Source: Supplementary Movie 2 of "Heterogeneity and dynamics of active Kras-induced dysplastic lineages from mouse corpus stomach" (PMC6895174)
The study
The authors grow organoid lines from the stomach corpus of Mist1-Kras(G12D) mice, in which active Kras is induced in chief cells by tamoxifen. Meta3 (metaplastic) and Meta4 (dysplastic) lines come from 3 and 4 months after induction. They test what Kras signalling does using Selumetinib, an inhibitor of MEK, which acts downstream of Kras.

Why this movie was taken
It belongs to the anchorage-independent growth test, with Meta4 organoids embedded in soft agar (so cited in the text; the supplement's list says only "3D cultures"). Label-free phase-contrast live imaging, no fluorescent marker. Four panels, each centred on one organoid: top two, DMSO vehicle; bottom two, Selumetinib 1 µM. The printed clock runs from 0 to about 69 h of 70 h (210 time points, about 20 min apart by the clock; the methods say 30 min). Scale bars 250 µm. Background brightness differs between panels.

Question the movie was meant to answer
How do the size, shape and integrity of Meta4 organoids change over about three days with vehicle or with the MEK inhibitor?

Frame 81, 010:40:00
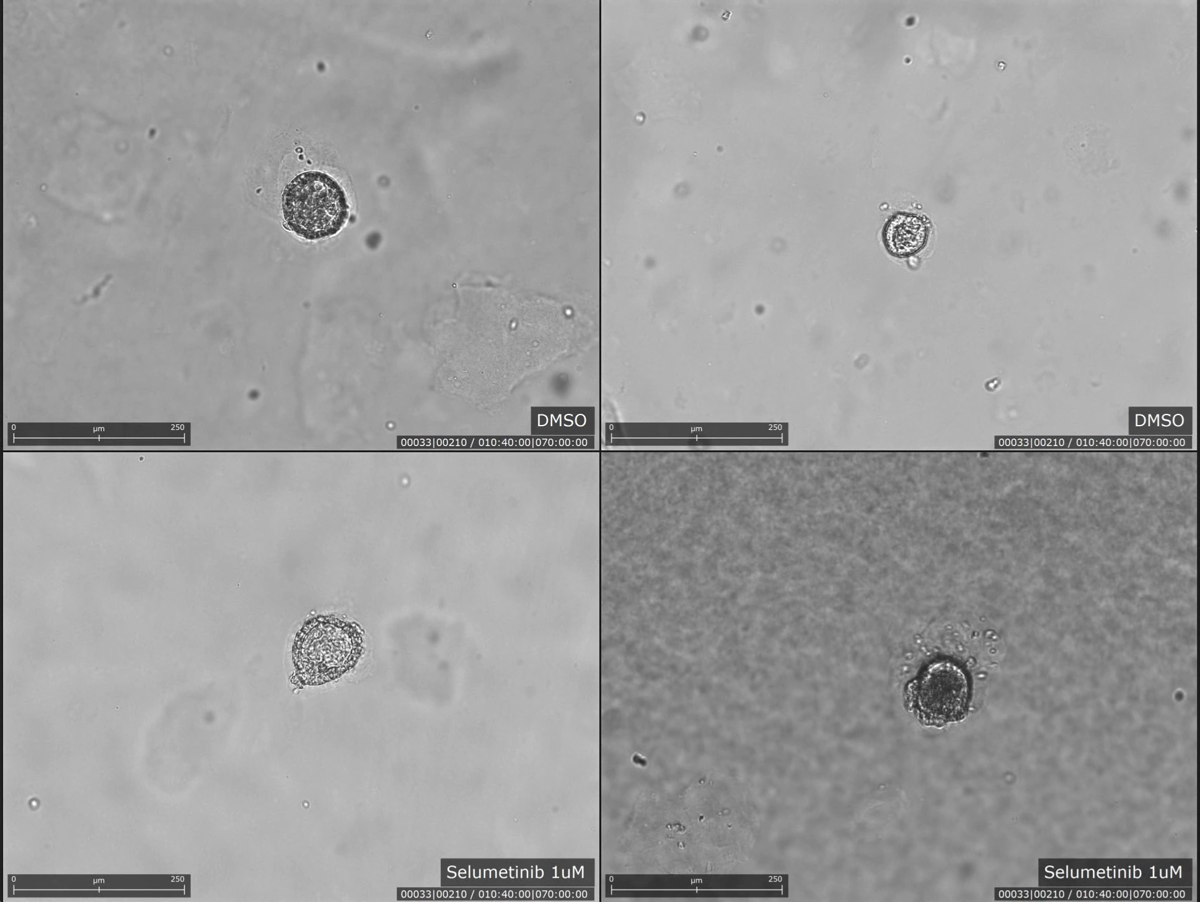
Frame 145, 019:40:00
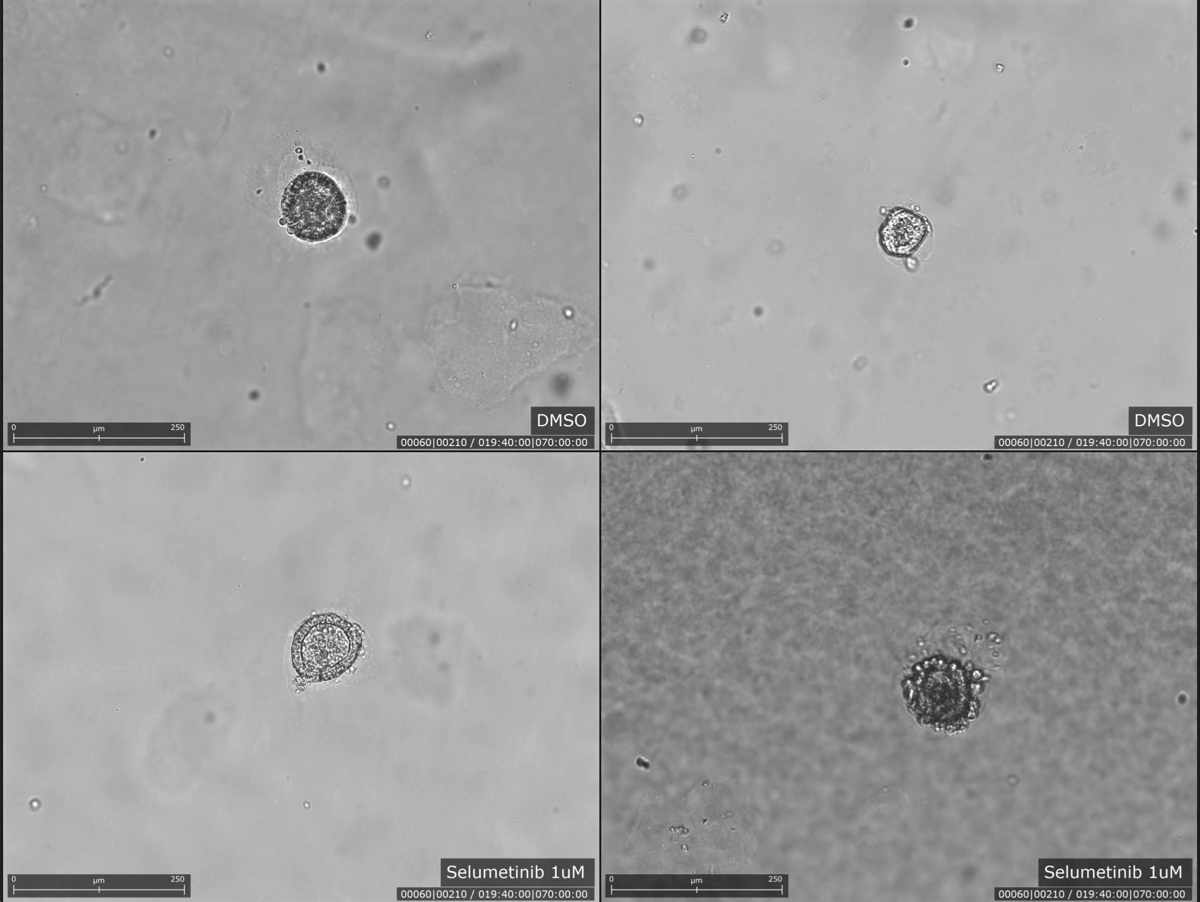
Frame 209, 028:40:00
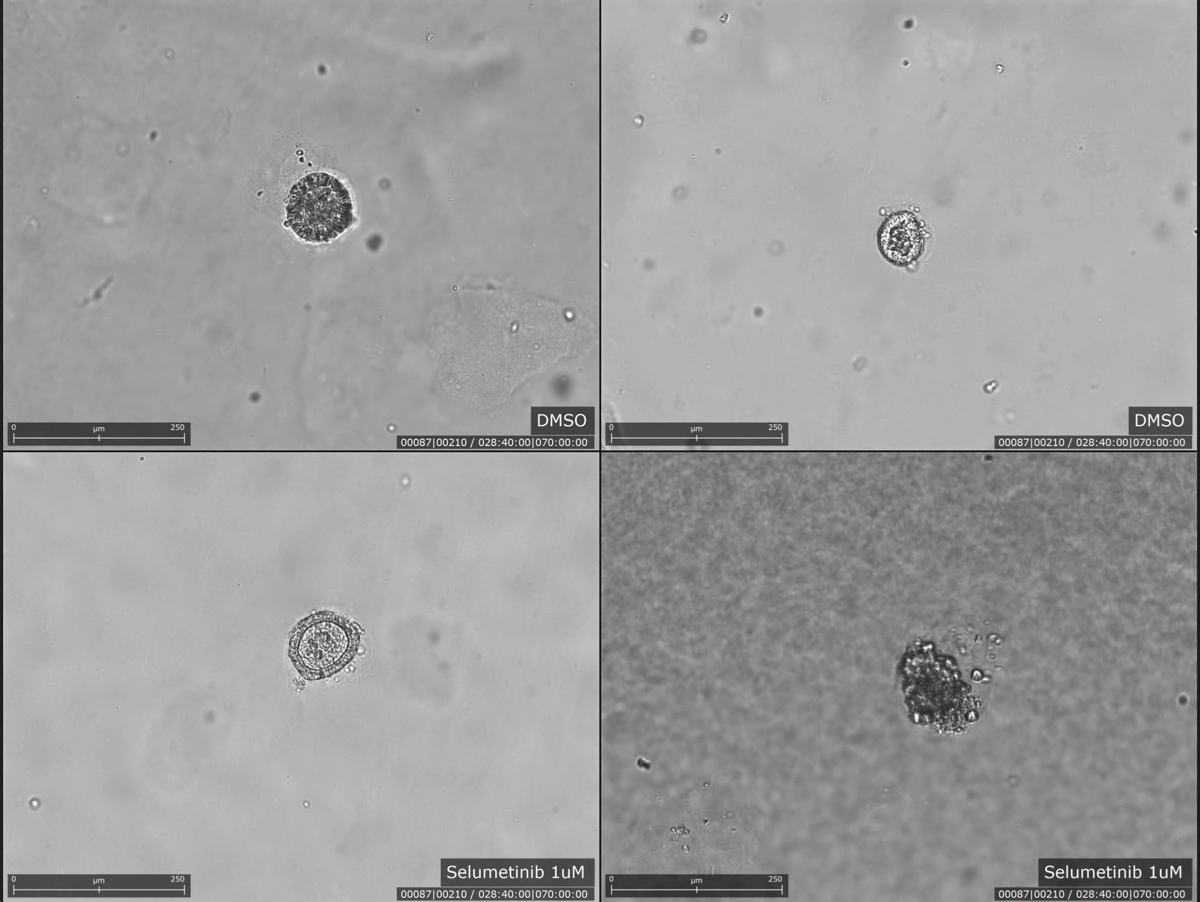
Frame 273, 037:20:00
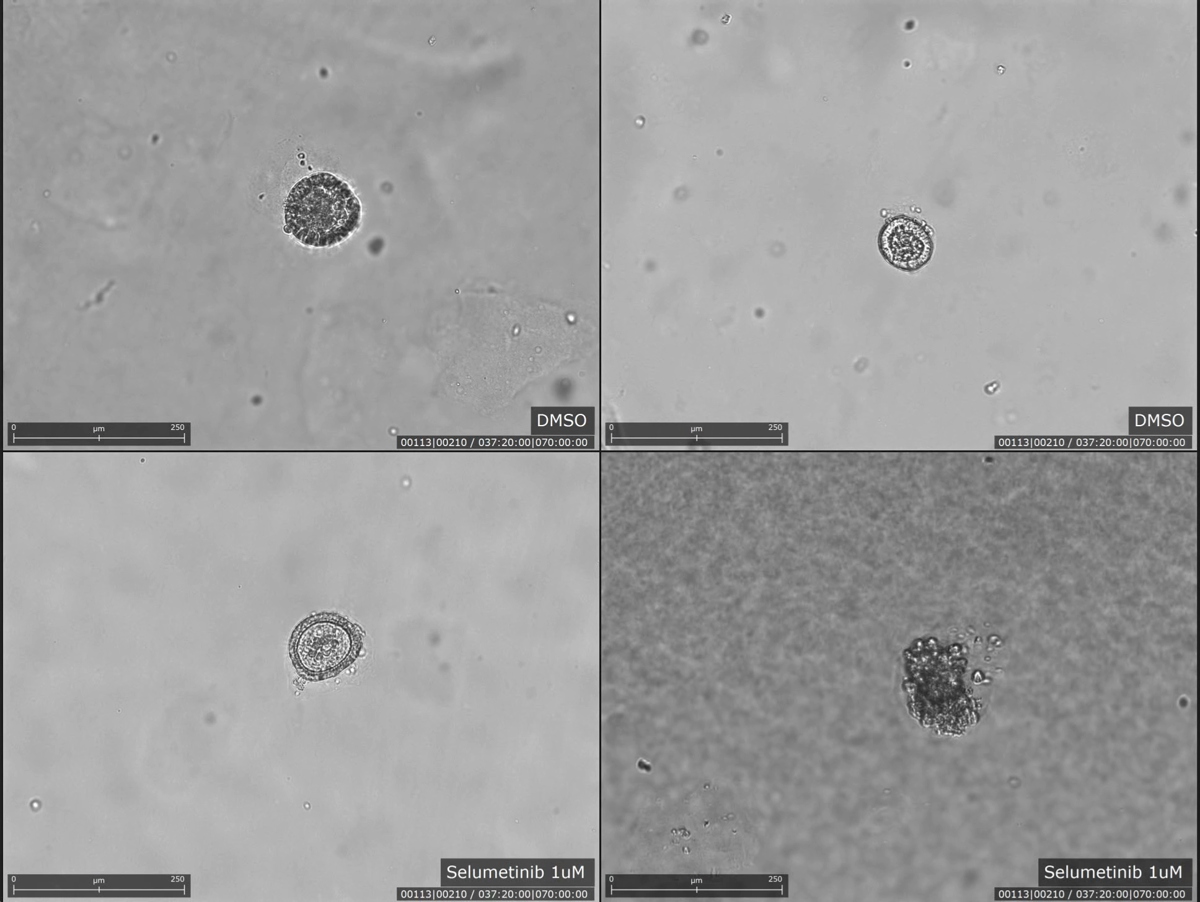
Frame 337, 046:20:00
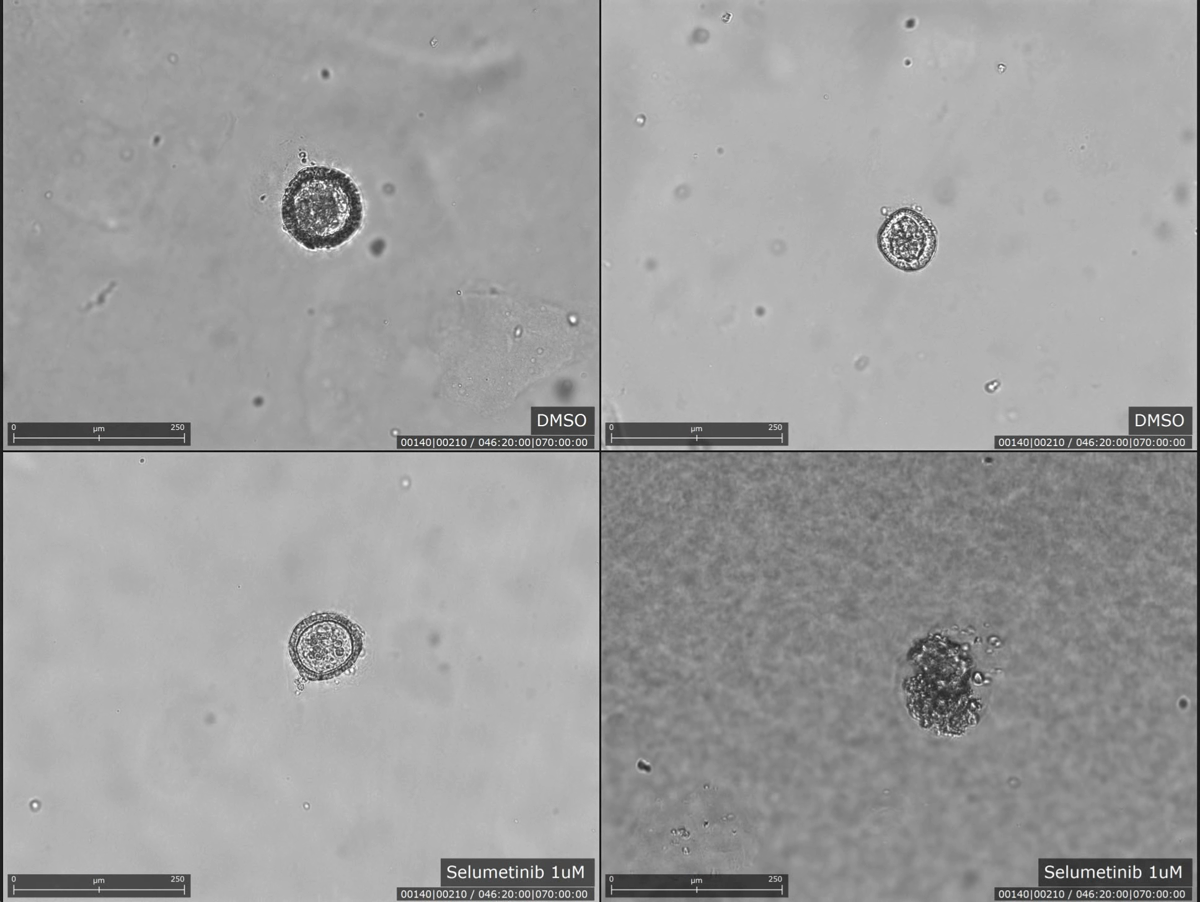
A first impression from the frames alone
The larger vehicle organoid expands mostly toward one side, into the halo of residual material. Frames show: against the nearby dark debris and the flake, the margins on the halo side advance by tens of micrometres, while the opposite margins advance several-fold less. The halo and its column of bodies are overrun, and only one or two bodies remain visible at the surface near the end. The notes treat growth as expansion about a centre. Inference: the organoid may be growing or crawling into a softer or adhesive pocket of old matrix, one side may proliferate more, or the gel may be stiffer on the other side. A residual matrix pocket that guides growth would matter for a test meant to be anchorage-independent.

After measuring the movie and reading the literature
Organoid regrows into a pre-existing pocket in agarose
After first shrinking, one stomach organoid in agarose grew about five times farther on one side than the other, into a faintly visible pocket that was there from the start, and the only other growing organoid did the same more weakly.

What cannot be tested comes first: the movie carries no stain, stiffness measurement or z-stack, and only two organoids grow. Cause is inferred.

The larger vehicle organoid does expand mainly to one side. Ten landmarks move together, so the field shift is drift, and registering on any single one leaves the result unchanged. Between about 11 and 69 h the upper-left margin advances about 60 um and the opposite margin about 11 um; the centroid shifts 26 um while the mean radius gains 32 um. The asymmetry holds for every segmentation setting and reference frame tried, from 5- to 14-fold.

Timing refines this. The organoid first shrinks, from 106 to 96 um in diameter, leaving an arc on its right. It refills; the right-hand fronts slow by 38-45 h while the upper-left front keeps going, from about 55 to 110 um.

The favoured side held a faint, bounded, granular halo from the first frame. Comparing only pixels equally far from the early organoid, early texture predicts which become occupied, with AUC 0.87 in 2 of 2 growing organoids, higher than in any of 35 rotations of the outline; rotations are correlated, so this is directional evidence rather than a strict probability. Against the reading, an automatic edge detector failed in both, texture on the left fades 8-16 px beyond the final outline, and the second organoid's bias is weak (1.4- to 3.3-fold) and it outgrows its halo.

Debris in the halo is at least partly pushed or carried ahead of the wall, not simply buried. All four panels show a halo or bounded space; one treated organoid merely shrinks, while the other, disintegrating, spreads into its halo. That favours room or softness over a need for adhesion, by eye and in one case. In Matrigel (Movie 1), off-centre growth is common in rough fits, so asymmetry alone is not special.

The likeliest reading is mechanical: growth follows a ready-made pocket and stalls against firmer agarose. Whether the pocket is a void, a tear or leftover Matrigel is unknown.

The passages of the paper read do not discuss this, but its two-week sections show colonies off-centre in larger bounded spaces. That gel defects and stress shape spheroids in agarose is established (PMC2645686). This is one clear and one weak example of a known kind, with a caution: organoids placed in agarose may not start in uniform gel.

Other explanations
1. Drift or gel flow: rejected; every single-landmark registration gives the same result. About 2%. 2. Focus or rolling out of plane: the wall stays sharp and debris is displaced on contact; no z-stack, so not fully excluded. About 5%. 3. Intrinsic one-sided proliferation or lumen swelling with the halo coincidental: not excluded. Off-centre growth is common in Movie 1: centroid shift/radius gain 0.37-1.24 in 8 of 8 rough circle fits (crowded, 1-4 px landmark scatter), against 0.82-1.17 here, so asymmetry alone is not special. About 18%; lowered by the texture test in 2 of 2. 4. Adhesive crawling into residual matrix: a possible contributor (about 15%, overlapping the main explanation); no protrusions resolved, the opposite margin does not retract. 5. Crack made by growth: the halo predates growth; a crack or void made at embedding is a form of the main explanation.

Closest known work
Nearest: PMC2645686 (opened by keyword; PLoS One 2009): tumour spheroids in agarose; those lying in gel cracks become oblate, shape follows the local stress field, and division is reduced toward high stress. Same: gel defects and resistance set shape and growth direction. Left as new: a hollow Kras stomach organoid, time-lapse, a pocket visible before growth, and early shrinkage then refilling. PMC10229611 (opened by keyword): printed gels constrain and guide organoid growth; engineered, not accidental. Abstract openings only, not opened: PMC2364140 and PMC10875056, solid stress and adhesive versus agarose matrices; PMC7164667, time-lapse of spheroids in soft agar. Seven searches returned nothing on residual-matrix pockets steering organoids in agarose.

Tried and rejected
Texture-threshold segmentation took in glow and halo; replaced by dark-wall segmentation, which was robust to settings. Automatic halo-edge radius: no useful match, rank 5 of 35 in both organoids; replaced by the distance-matched pixel test. Rotated-crescent texture in the larger organoid: 1.47 against 0.66-0.86 for 90-210 deg, but 1.26-1.39 for rotations of 10-30 deg either way except 1.16 at -20 deg, so it is directional, not sharp. Movie 1 threshold segmentation failed for all but one; circle fits are rough. Template tracking of the bodies lost lock after about frame 337.

